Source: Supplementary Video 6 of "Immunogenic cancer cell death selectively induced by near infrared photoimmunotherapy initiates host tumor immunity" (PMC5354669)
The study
The authors treat cultured cells with an antibody linked to a light-activated dye, IR700, expose them to near-infrared light, and examine how the cells respond using several kinds of live microscopy and immunological assays.

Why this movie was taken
It is one of the volumetric movies made with a dual-view light-sheet microscope (diSPIM) to follow the shape of a single cell and the GFP inside it. The cell is a mouse fibroblast line, NIH3T3, carrying the HER2 gene and expressing GFP (3T3-HER2-GFP). It was incubated for 6 h with trastuzumab-IR700, which targets HER2, and given near-infrared laser light for 60 s during imaging; the exact moment is not marked in the frames supplied. Green is GFP within the cell. One panel, a rendered 3D volume (40 planes, 1 µm apart), one volume every 5 s. The printed clock, read as min:s, runs from 00:00 to 24:50. Scale bar 50 µm.

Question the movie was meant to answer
Do the cell's shape, its volume and its GFP signal change over the recording, and if so, when and how?

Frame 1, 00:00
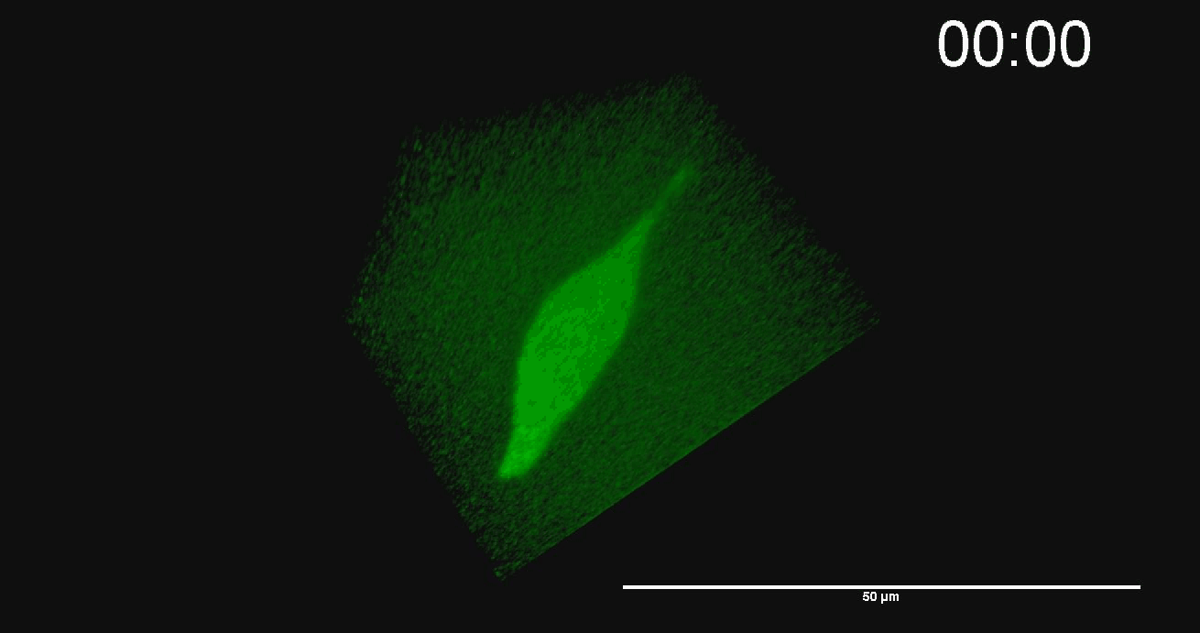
This is a single living fibroblast whose spindle shape is held by cortical actin, microtubules and adhesions to its substrate, while its plasma membrane and ion pumps keep salt, water and protein gradients steady. HER2 in that membrane has bound trastuzumab-IR700. After 6 h of incubation much of the conjugate is probably still at the surface, with some taken into endosomes, but neither receptor nor dye is visible here. GFP is the only reporter. As a protein of about 27 kDa, it stays inside an intact cell and fills the cytosol, so it outlines cell shape and can report dilution if the cell swells or loss if the membrane becomes leaky to proteins. The experiment asks whether exciting IR700 at the membrane disturbs that barrier and the cell's volume control.

At 00:00 the cell looks intact and well spread: it is about 29 µm long including its processes and only about 7 µm wide, with a thin process at one end and a short, blunt one at the other. GFP fills the body and has a sharp edge against the medium, with no blebs or swelling, which suggests a sealed membrane. The brighter blunt end may be thicker cytoplasm or a rendering effect. This serves as the baseline, presumably before illumination.

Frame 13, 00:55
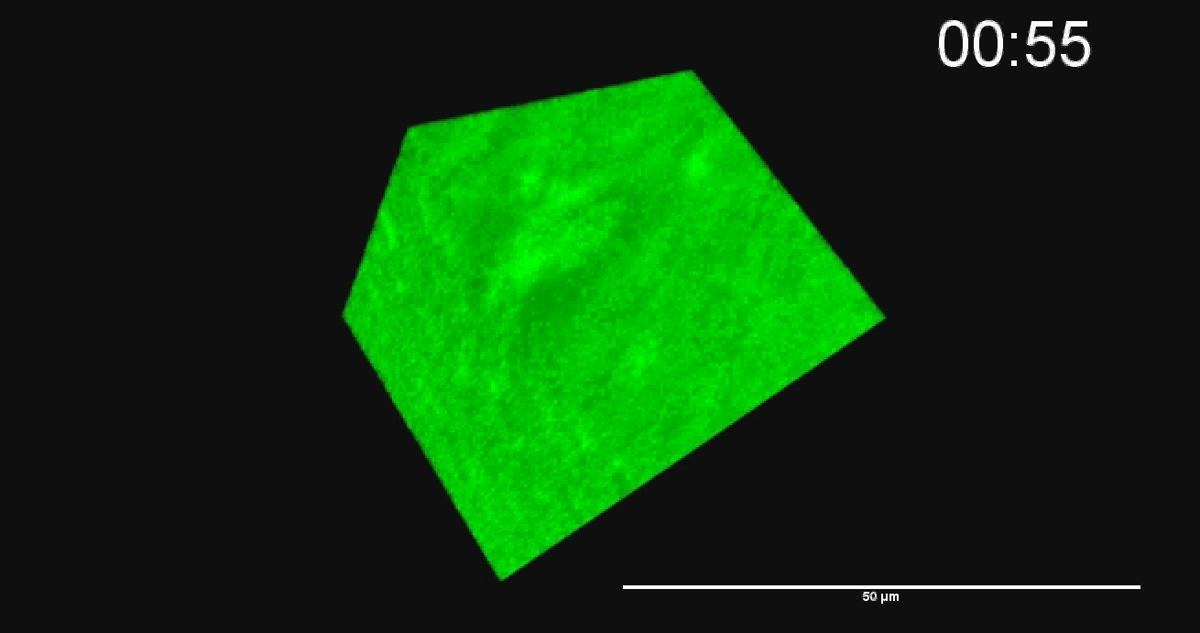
The cell is probably receiving its near-infrared dose now, so IR700 bound to HER2 at its membrane should be absorbing light. From 00:05 to 00:55 signal floods the whole imaged volume, medium included, most likely because laser light is reaching the detector. GFP leaking from one cell could not fill that space so evenly within 5 s, so this is neither a GFP rise nor a leak. It supports reading 00:00 as the pre-illumination baseline.

At 00:05 a faint outline still traces the spindle, so the cell had not grossly rounded or burst at the start. After that only vague shading remains near its position, and swelling, blebbing or GFP loss cannot be judged. In other work, excited IR700 produces reactive oxygen and sheds its water-soluble side groups, leaving an aggregation-prone conjugate thought to strain and weaken the membrane. Such damage may be starting here, with salt and water entry to follow, but these frames cannot show it.

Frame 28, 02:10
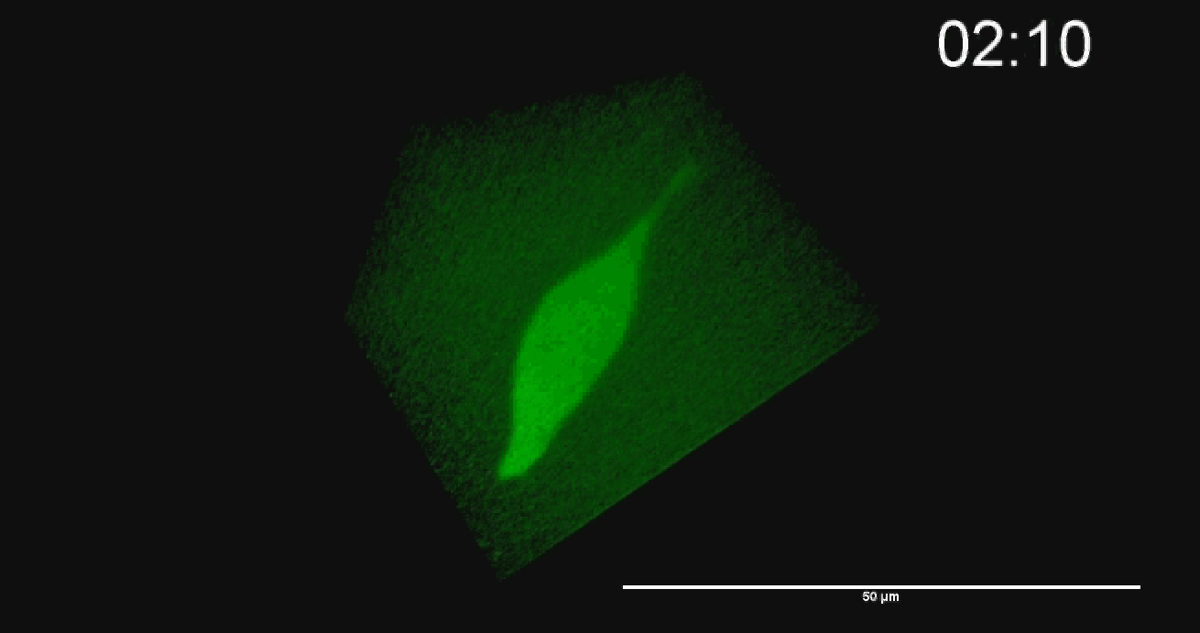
The fibroblast has come through the light dose with its spindle shape and GFP intact, but its body may already be starting to take up water. The flooding signal weakens at 01:05 and is gone by 01:10. That fits a 60 s exposure starting near 00:05 and strengthens the view that the flood was laser light, not GFP.

At 01:10 the body is still about 7 µm wide, essentially its baseline, with its thin process extended. By 02:10 it is about 0.2–0.3 µm wider and its outline encloses about 3–4% more area, a change close to the limit of measurement. If real, it would fit ions entering through lesions too small for GFP, with water following as solute accumulates faster than pumps can remove it. A small cytoskeletal adjustment would look the same.

The edge stays smooth and unblebbed and GFP stays within a few percent of its starting level, so the cortex is probably attached and no bulk protein leak has opened. The response is mild beside that of another treated cell in the study's Video 5, which was visibly larger once the light ended and blebbed within half a minute.

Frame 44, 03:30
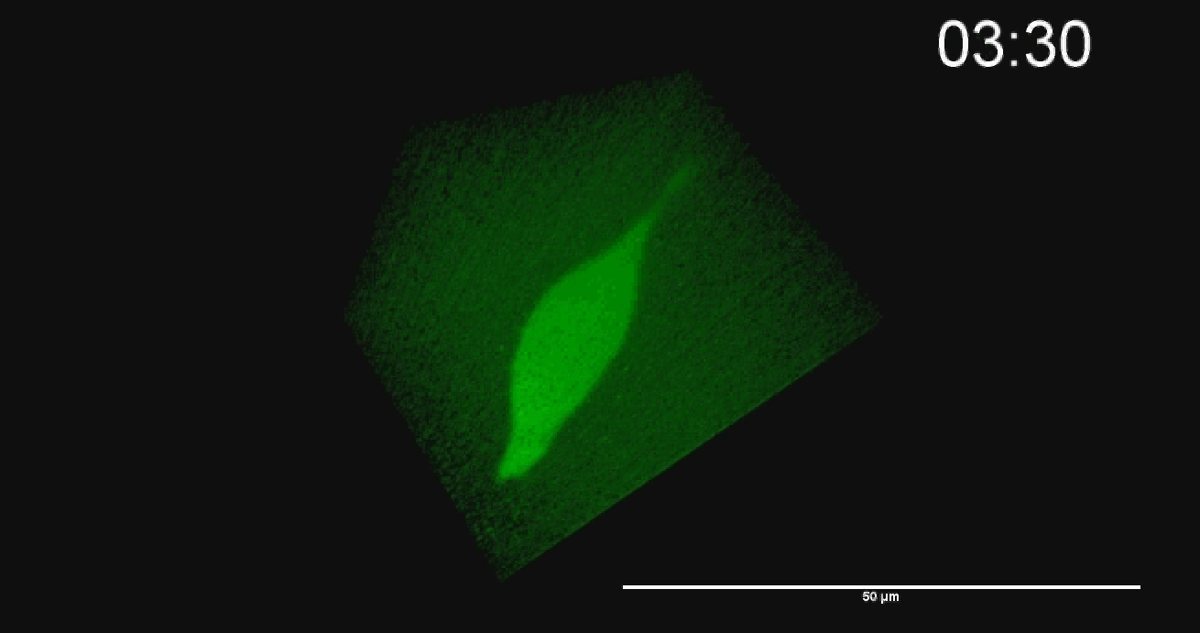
The fibroblast is widening slowly while keeping its protein inside, almost two and a half minutes after the presumed end of the light dose. From 02:10 to 03:30 its body grows from about 7.2 to 7.5 µm across, mostly on one flank, and its outline now encloses about 7% more area than at baseline. Both ends keep their positions, so adhesions still support the spindle and only the middle expands. This fits slow water entry behind a small ion leak better than a cell at rest, although rotation or a cytoskeletal adjustment could still contribute.

The edge is smooth and unblebbed, and GFP in the body is within a few percent of its starting level, so no holes large enough to pass a 27 kDa protein are evident. GFP in the thin process fades a little more than in the body, which could mean thinning or bleaching.

In other work, 3T3/Her cells given 48 s of near-infrared light swelled by up to 30% and burst on average about 155 s afterwards [PMC5732807]. This cell is close to that delay with gentler swelling, so its injury is probably milder, though light source and dose differ.

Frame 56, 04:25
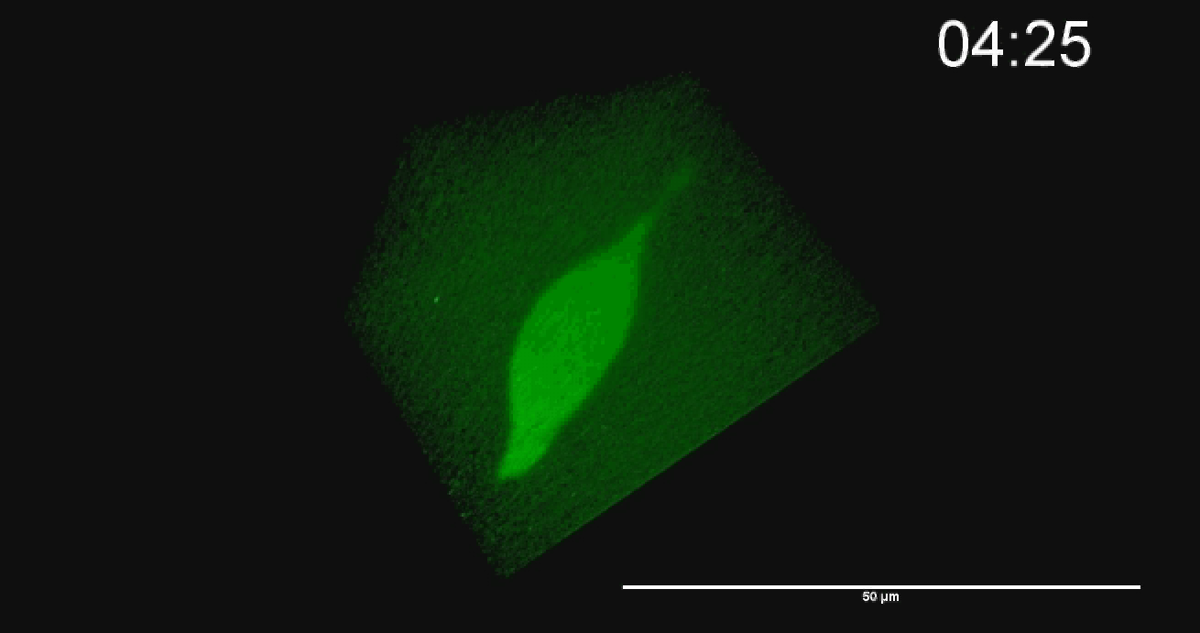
The fibroblast continues to widen, probably as water enters slowly, about three and a quarter minutes after the presumed end of the light dose. From 03:30 to 04:25 its body grows from about 7.5 to 7.8 µm across, with both flanks moving outward, and its outline is now about 10% larger than at baseline. Both ends stay in place. Steady growth in one direction since the light is more than a passing adjustment of shape, although one rendered view does not measure thickness.

GFP in the body has fallen to a little over nine tenths of its starting level while the signal from the medium has not dimmed. Dilution of a fixed amount of GFP in a larger volume would do this; bleaching confined to the cell would too. The edge is smooth, no bleb forms and no halo spreads around the cell, so the membrane still holds protein.

The thin process keeps fading between body and tip, and its tip looks slightly blunter from about 04:00. Cytoplasm may be leaving it for the body as membrane tension rises, or a thin extension may simply show bleaching first.

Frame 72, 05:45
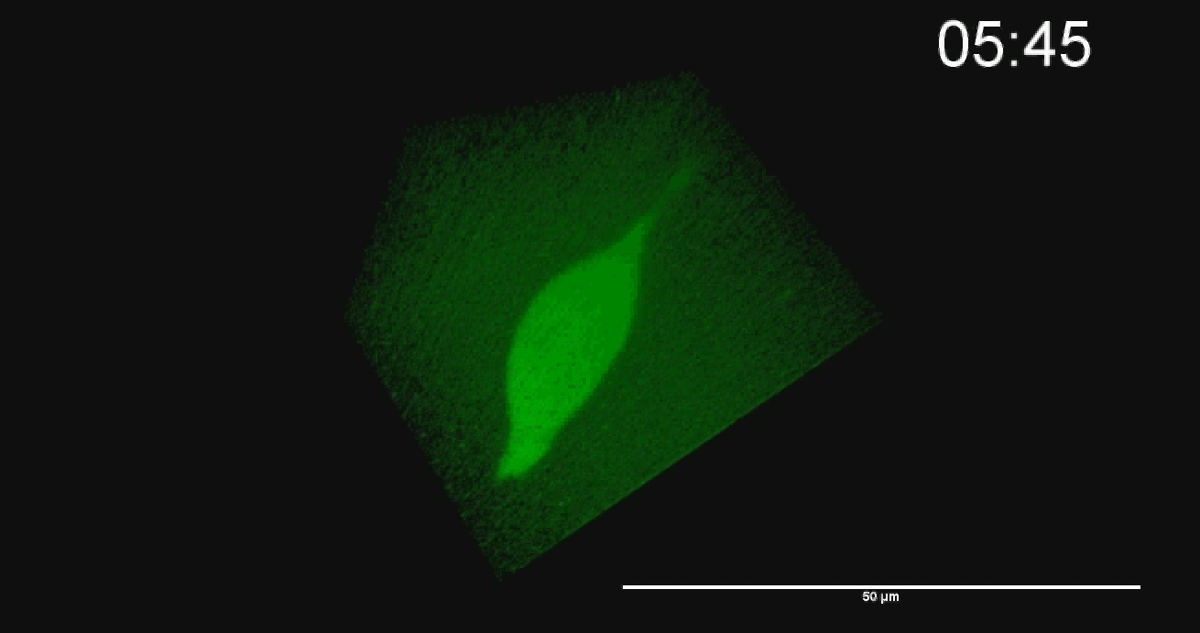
The fibroblast's body is clearly larger than at the start and is probably swelling slowly, more than four and a half minutes after the presumed end of the light dose. From 04:25 to 05:45 it widens from about 7.8 to 8.0 µm, and its outline now encloses roughly 14% more area than at baseline. The flank beside the blunt end fills out most, leaving a clearer waist where the end joins the body. Water following ions through small lesions would round the middle in this way while the anchored ends resist; rounding by cortical tension remains possible but would not by itself enlarge the outline of a body that keeps its length.

GFP in the body is about 9% below its starting level. An untreated, unlit cell in the study's Video 7 kept its GFP over a similar recording, so dilution is a better explanation than bleaching if imaging was comparable. The edge stays smooth and unblebbed, which argues against a bulk protein leak or cortical detachment.

The thin process keeps fading but remains continuous, with its tip in place.

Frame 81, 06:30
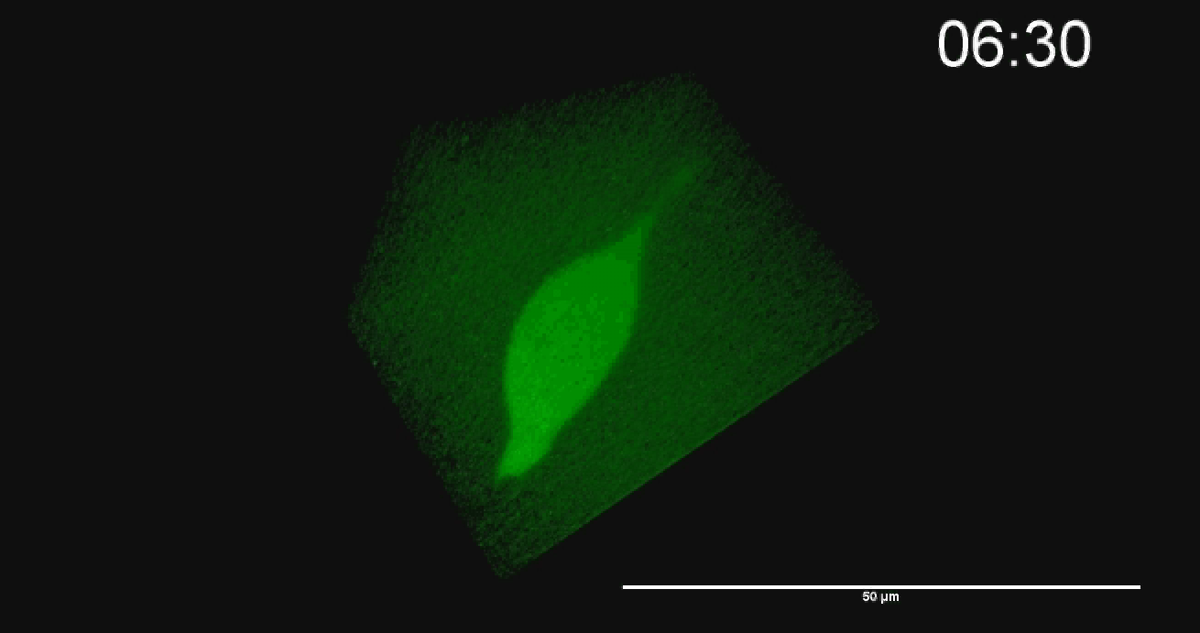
The fibroblast is now widening faster, almost five and a half minutes after the presumed end of the light dose, while its membrane still holds GFP. From 05:45 to 06:30 its body goes from about 8.0 to 8.4 µm across, more in 45 s than in the previous 80 s, and its outline is now about 18% larger than at baseline. Both flanks move outward, the one beside the blunt end more, so the waist sharpens while both ends stay anchored.

The acceleration suggests that ions are entering faster than pumps remove them, perhaps because lesions are enlarging or because ATP and pump capacity are falling behind. A cortex that yields as it stretches could also speed the expansion without a larger leak; GFP cannot separate these.

The edge remains smooth and unblebbed, so the membrane probably remains attached to its cortex. GFP in the body is now roughly a tenth below its starting level without any halo, which fits dilution better than leakage. The thin process is fainter but has not retracted.

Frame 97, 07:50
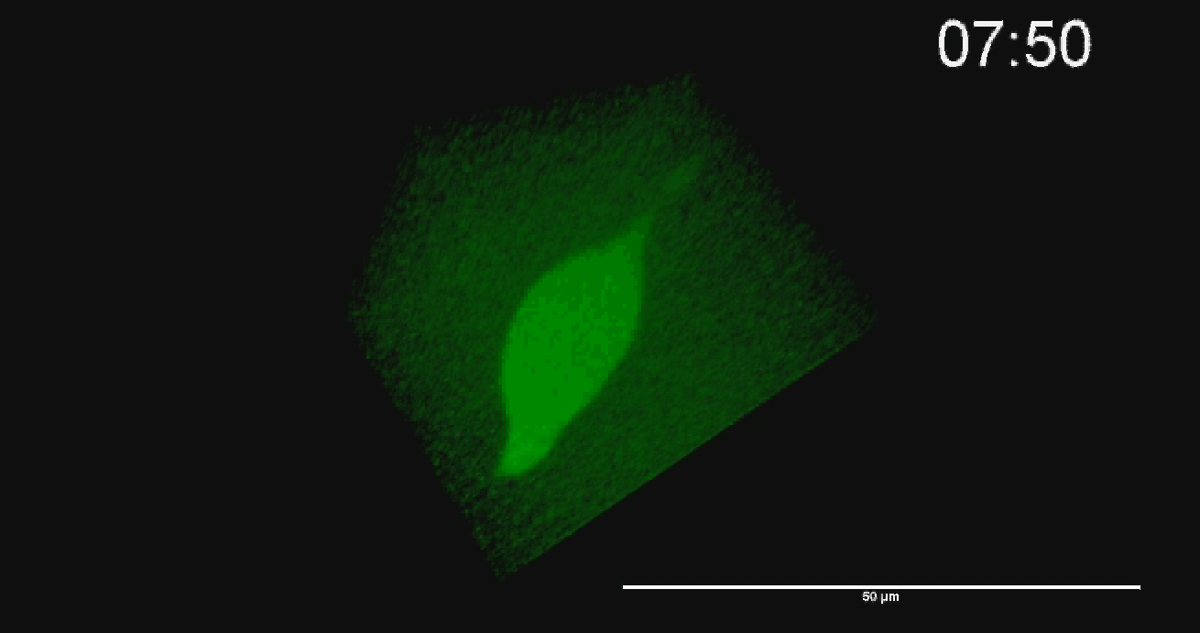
The fibroblast is in its fastest widening so far, probably taking up water quickly, almost seven minutes after the presumed end of the light dose. From 06:30 to 07:50 its body grows from about 8.4 to roughly 9.1 µm across, both flanks move outward while both ends stay in place, and its outline is now more than a quarter larger than at baseline. The shoulder leading into the thin process fills as well, so the taper shortens. Widening at both flanks and the shoulder without shortening the cell as a whole points to added volume rather than a one-sided cytoskeletal adjustment, though thickness remains unseen.

Ions are probably entering through lesions too small for GFP, faster than pumps can expel them. GFP in the body is about 15% below its starting level, again with no halo, which fits dilution of a retained protein. The edge stays smooth and unblebbed, so the membrane probably remains attached to its cortex even as it is stretched.

The thin process fades further next to the body, which may mean that it is thinning as the body rounds.

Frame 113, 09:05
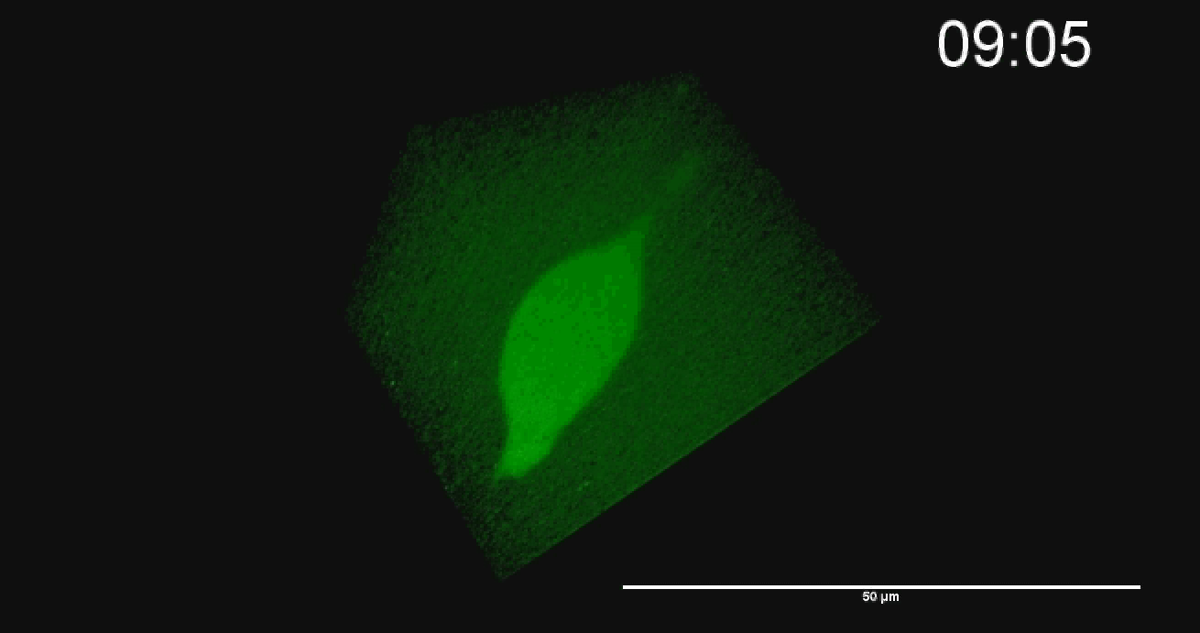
The fibroblast is still widening but more slowly, about eight minutes after the presumed end of the light dose. From 07:50 to 09:05 its body goes from roughly 9.1 to 9.3 µm across, well under the pace of the previous interval, and its outline is now about 30% larger than at baseline. Most of the movement is on the flank beside the blunt end, which sharpens the waist there; the opposite flank hardly moves.

The slowing suggests that water entry is meeting more resistance. Cortical and membrane tension rise as a cell fills, pumps may be catching up, or some lesions may have resealed. A stretched cortex would also make the better-anchored flank the stiffer one.

GFP in the body stays about 15% below its starting level, matching the slower expansion. The edge remains smooth and unblebbed and no GFP spreads into the medium, so neither cortical detachment nor a protein-sized leak is evident. The thin process grows fainter without retracting.

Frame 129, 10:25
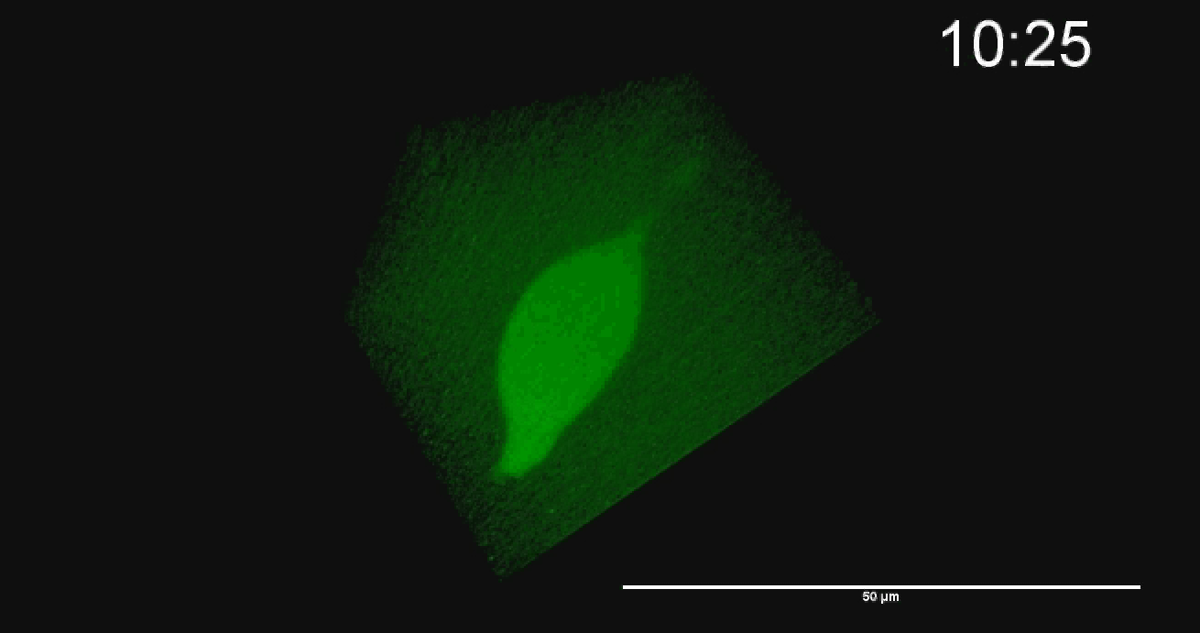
The fibroblast's body goes on swelling slowly, about nine minutes after the presumed end of the light dose, while its membrane still holds GFP. From 09:05 to 10:25 it widens from about 9.3 to 9.5 µm, and the shoulder leading into the thin process fills out, so the body meets the process more abruptly. Its outline is now roughly a third larger than at baseline.

Water following a small ion leak would fill the body between its anchored ends. Cortical contraction could draw cytoplasm out of the process, but so slender a process holds too little to account for the body's growth. GFP in the body has dimmed to about four fifths of its starting level, close to what dilution would give if the amount of protein were unchanged. The edge stays smooth and unblebbed, so neither a protein-sized leak nor cortical detachment is evident.

The stretch of process between body and tip is now almost lost in the background, with a faint tip still in place. It may have drained to a fine tether, or dimmed below detection; severing cannot be inferred.

